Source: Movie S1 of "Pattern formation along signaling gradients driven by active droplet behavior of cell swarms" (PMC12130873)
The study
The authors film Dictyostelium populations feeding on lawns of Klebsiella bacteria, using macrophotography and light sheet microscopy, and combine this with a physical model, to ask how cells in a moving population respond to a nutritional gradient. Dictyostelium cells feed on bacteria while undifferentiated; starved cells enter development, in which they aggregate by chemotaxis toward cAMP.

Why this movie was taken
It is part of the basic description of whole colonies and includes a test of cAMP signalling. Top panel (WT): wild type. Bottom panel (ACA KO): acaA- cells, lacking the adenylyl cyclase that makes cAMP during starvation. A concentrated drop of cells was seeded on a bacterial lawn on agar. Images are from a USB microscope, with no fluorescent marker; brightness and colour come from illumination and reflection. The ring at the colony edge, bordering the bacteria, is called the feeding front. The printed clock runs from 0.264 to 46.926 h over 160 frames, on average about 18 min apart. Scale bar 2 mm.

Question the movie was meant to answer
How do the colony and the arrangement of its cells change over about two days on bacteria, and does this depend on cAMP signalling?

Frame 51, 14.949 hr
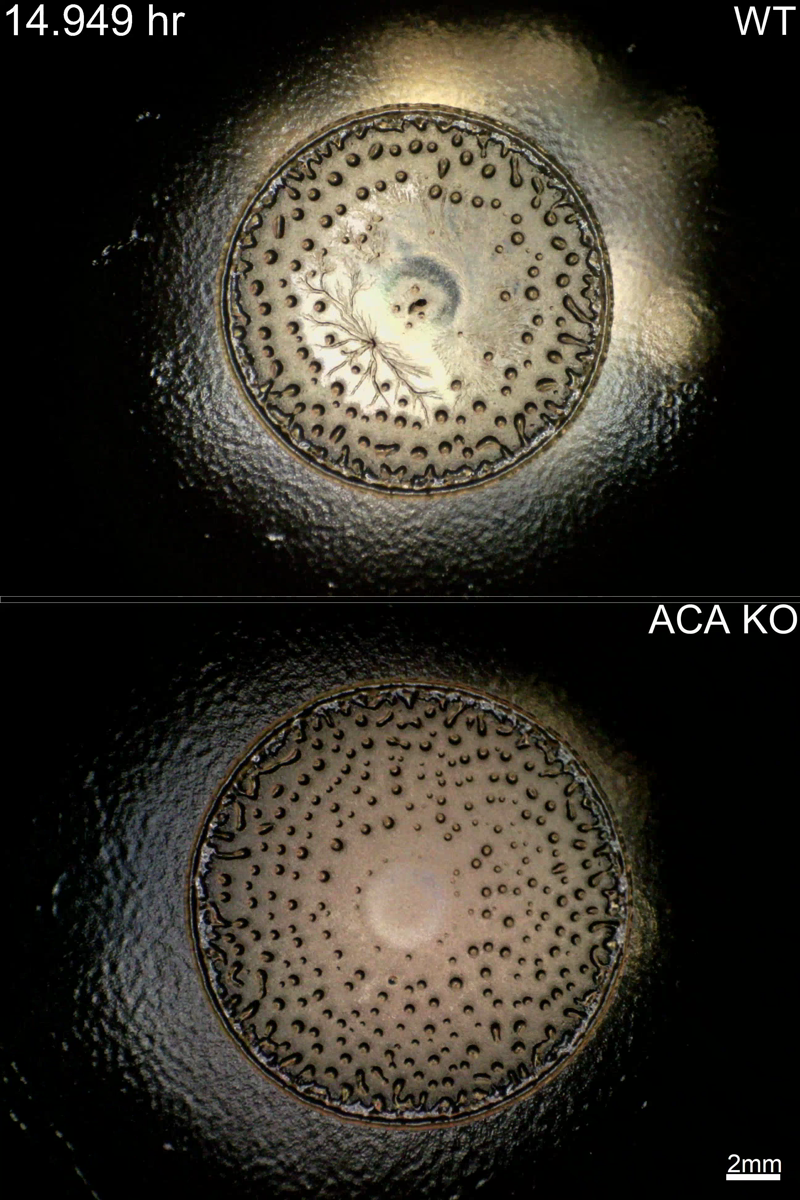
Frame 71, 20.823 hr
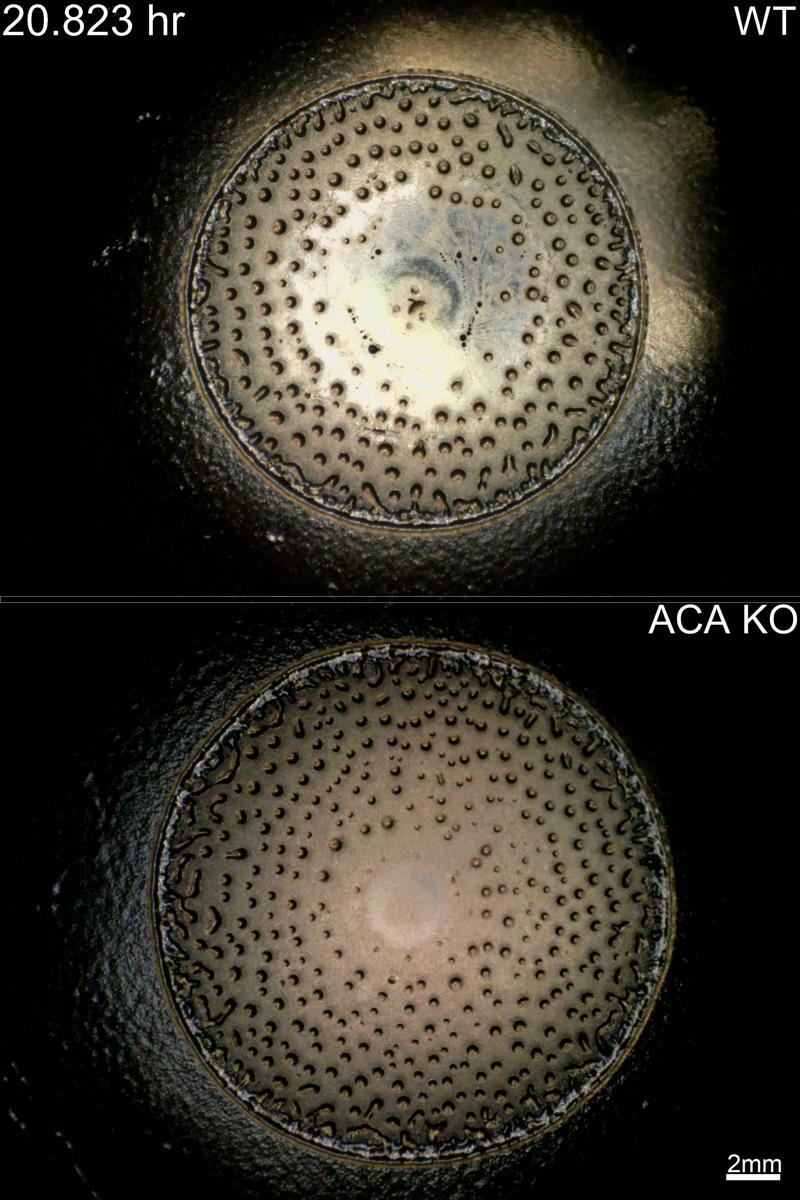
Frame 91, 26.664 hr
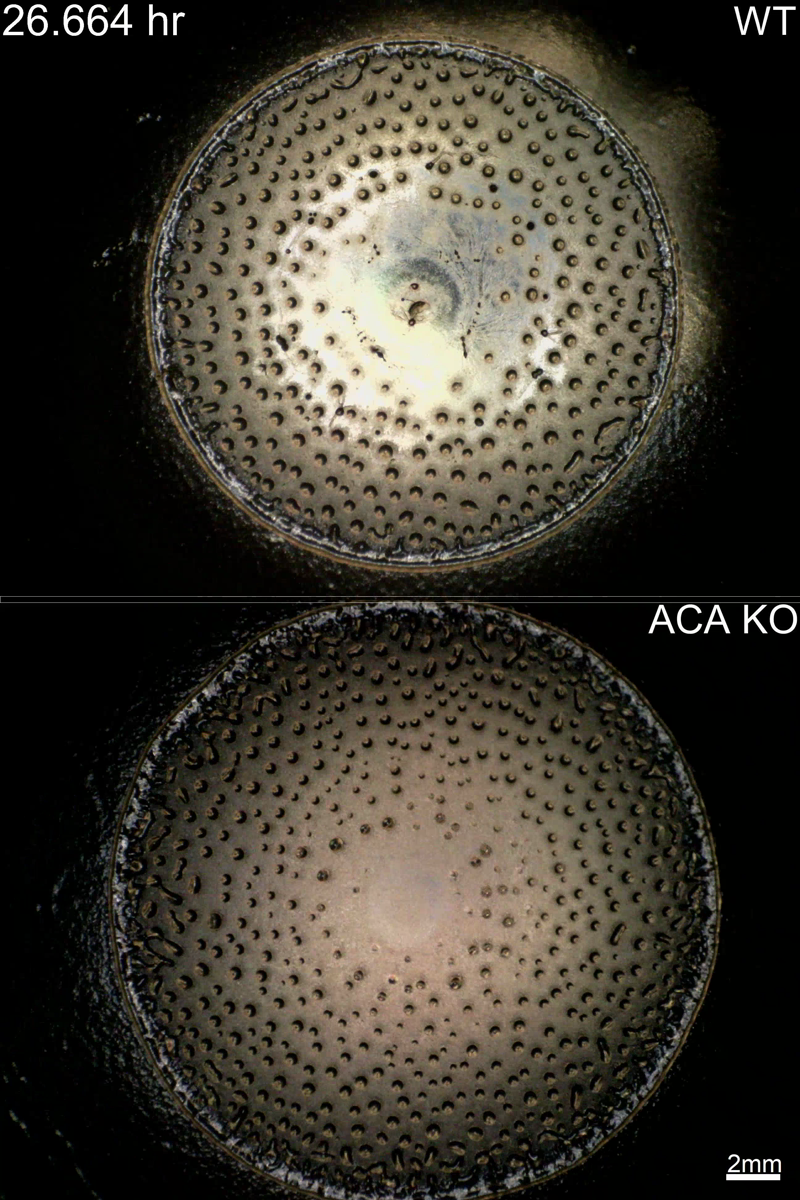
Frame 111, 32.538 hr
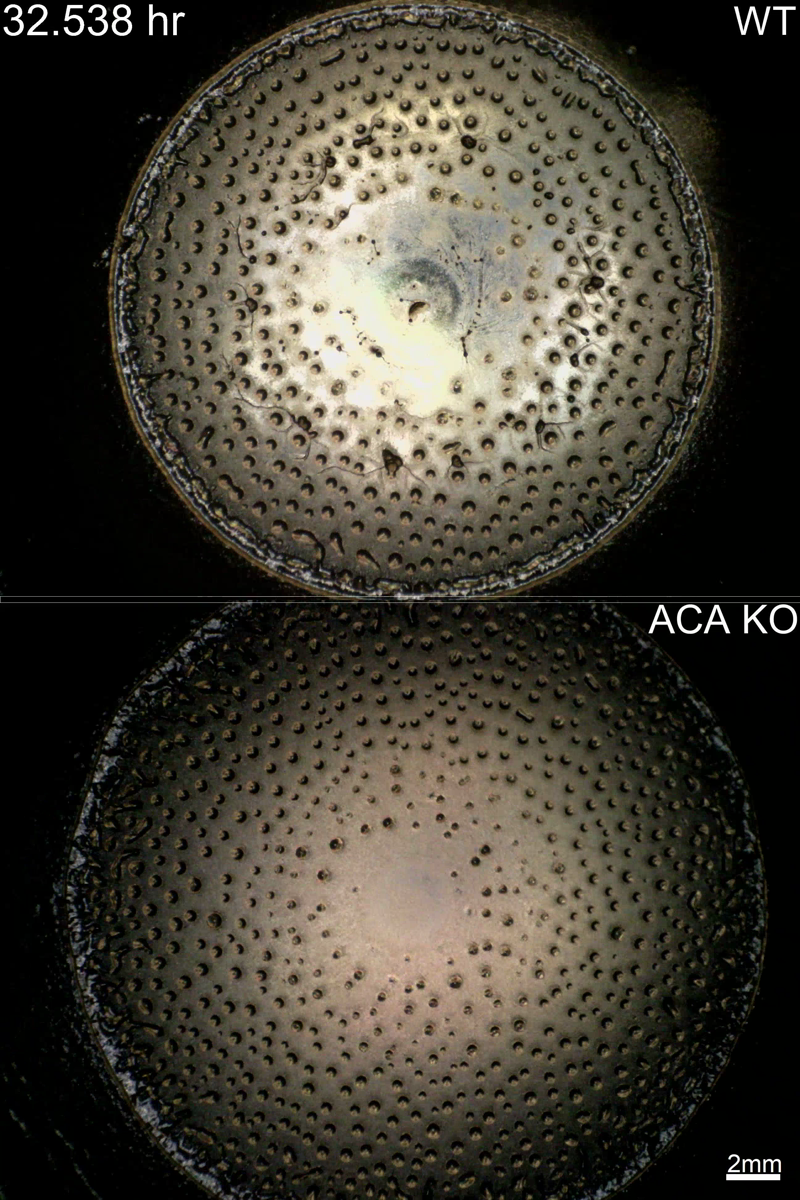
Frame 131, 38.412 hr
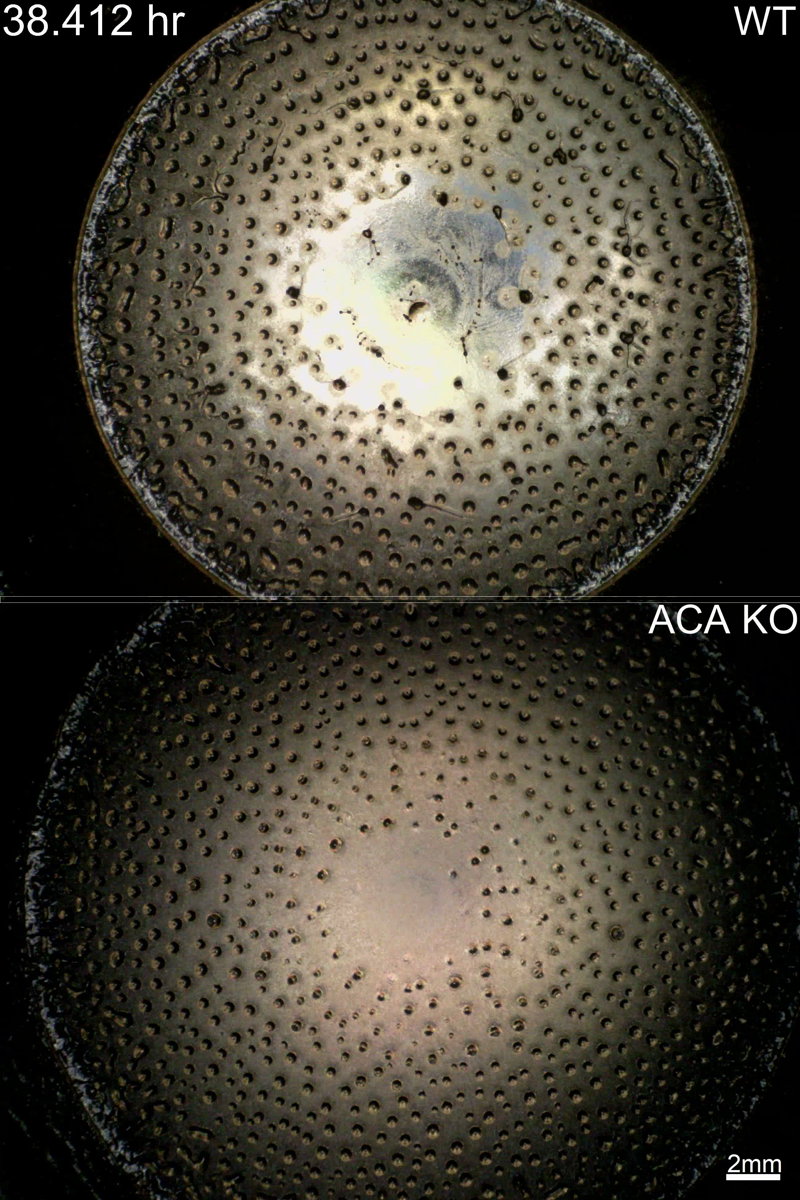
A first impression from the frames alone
Neighbouring cells enter aggregation on two schedules, about 15-20 h and 32-38 h after the front passes. Frames: dispersed cells stream past mounds that stay put; mounds at the same radius are emptied by their own streams only many hours later. Two outward waves therefore cross one colony. By eye the mound wave moves from 4-5 mm near 34 h to about 6 mm at 47 h, slower than the front, so its lag seems to lengthen. Inference: mounds delay starvation or resist cAMP, through retained bacteria, confinement or adhesion.

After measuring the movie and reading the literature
Shed cell clumps develop later than neighbouring cells
Behind an advancing colony of feeding amoebae, scattered cells stream together first, and the dense clumps beside them stay intact and empty roughly 9-19 hours later, a delay that the authors already report.

What came out against the claim, first. The reader's lengthening clump lag is not supported: in the 11 mounds I could follow, lag falls with radius, though that trend has biases of its own. A simple contrast threshold loses wild-type and acaA- mounds alike, 33 of 61 and 57 of 110. Why clumps wait cannot be tested here, since no starvation reporter, cAMP sensor or transplant was filmed.

What is seen is the two schedules. As the colony eats outward it leaves single cells and dense clumps. Single cells stream first. A radius-time map shows bursts behind the wild-type front and none behind the acaA- front, at about 14-17, 22, 29.5, 35.5 and 42 h, further out each time, mostly 14-21 h behind the front. Clumps beside them stay: 35 inner mounds keep a median 0.95 of their contrast through the first streaming, and 6% fall below 0.6.

Clumps go later. Neighbours turn pale and stream to shared centres at about 30-38 h and again, further out, at about 40-43 h. An automatic search gave 20 sharp losses among 61 inner wild-type mounds; on inspection 11 are mounds emptying, and the rest are fading small mounds or aggregates. Neither of the 2 found among 110 acaA- mounds is stream emptying. In 11 of 11 the local burst of single-cell streaming came first, by 9.4-19.4 h, median 16.7 h. That search was limited to hours before 27, so the order is partly built in; the map and the frames support it independently. Movie S2 repeats the order; S3 and S7 cannot test it.

On mechanism, extracellular food is unlikely but not excluded. Bacterial colour in detached clumps is near background within hours in Movie S3, and Fig. S3A agrees. Cohesion remains a guess.

The finding is already the authors'. They state that clumps withstand rounds of signalling by neighbours, live about 24 h and have development suspended by around a day; Fig. 1, Fig. S1 and the Movie S2 legend show it. Their laboratory had described stepwise aggregation behind a feeding front.

What is left is a number from one colony: clumps empty a median 16.7 h after their neighbours stream. This is shorter than a day, but it is measured from visible streaming, whereas the paper counts from a cited 4-6 h onset of signalling, so the two do not conflict.

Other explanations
1. Retained extracellular bacteria. Against: in Movie S3, blue-channel signal in clumps 150 px or more behind the front is 15-20 grey levels, between clumps 14-22, lawn 104-107. In its favour: attached clumps carry more in 2 of 4 frames (42 vs 27, 37 vs 23), and at 300-500 px clumps are slightly higher in all three frames measured (16-18 vs 14-14.5), which may be colour spill from the brighter cells. Fig. S3A shows no bacteria in detached clumps. Limits: 8-bit projection, 7 h, food inside cells unseen. About 15%.

2. Mound cells on time but held mechanically. Fits the droplet shape and abrupt release. Untested; about 50% with confinement.

3. Optical fading or slow spreading. Explains threshold losses in both strains (33/61, 57/110) and 3 of the 20 WT sharp losses. Does not explain the 11 that leave by streams.

4. Larger mounds take longer. Size with lag 0.29, p=0.21; size with time 0.40, p=0.08, n=20, a set that includes the 9 non-mound or fading events: undecided. The 3 fading ones are small and early (27-30 h), in the direction of this rival.

5. A shared trigger rather than a clock in each mound. Neighbours release together; source of the trigger unknown.

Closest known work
PMC12130873 (opened; source): same finding and interpretation. Left as new: only the local timing in one colony.

PMC10730084 (opened; same laboratory): behind a feeding front, aggregation occurs in discrete events about every 4 h (up to 10 h), and starvation time does not precisely predict it. Same: stepwise, heterogeneous aggregation. Differs: it concerns aggregation into developmental mounds, not shed clumps that delay.

PMC4184345 (abstract only): up to 15% of starved cells do not aggregate; no clumps.

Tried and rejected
First script failed on a missing module. First two mound detectors were wrong for WT because of a spurious early front position; replaced by the fitted front. Threshold loss does not separate strains. Automatic sharp loss overcounted: 20 of 61 reduced to 11 on inspection. The first paired test picked bursts at 8-11 h, before any streaming, for 10 of 20 mounds, giving a false median delay of 22.6 h; repeated with a later start. Early 27 px shift from phase correlation not seen by eye and not used. No duplicated frames in the main movie. Mound size undecided. Lengthening lag not supported. Movie S7 not informative.

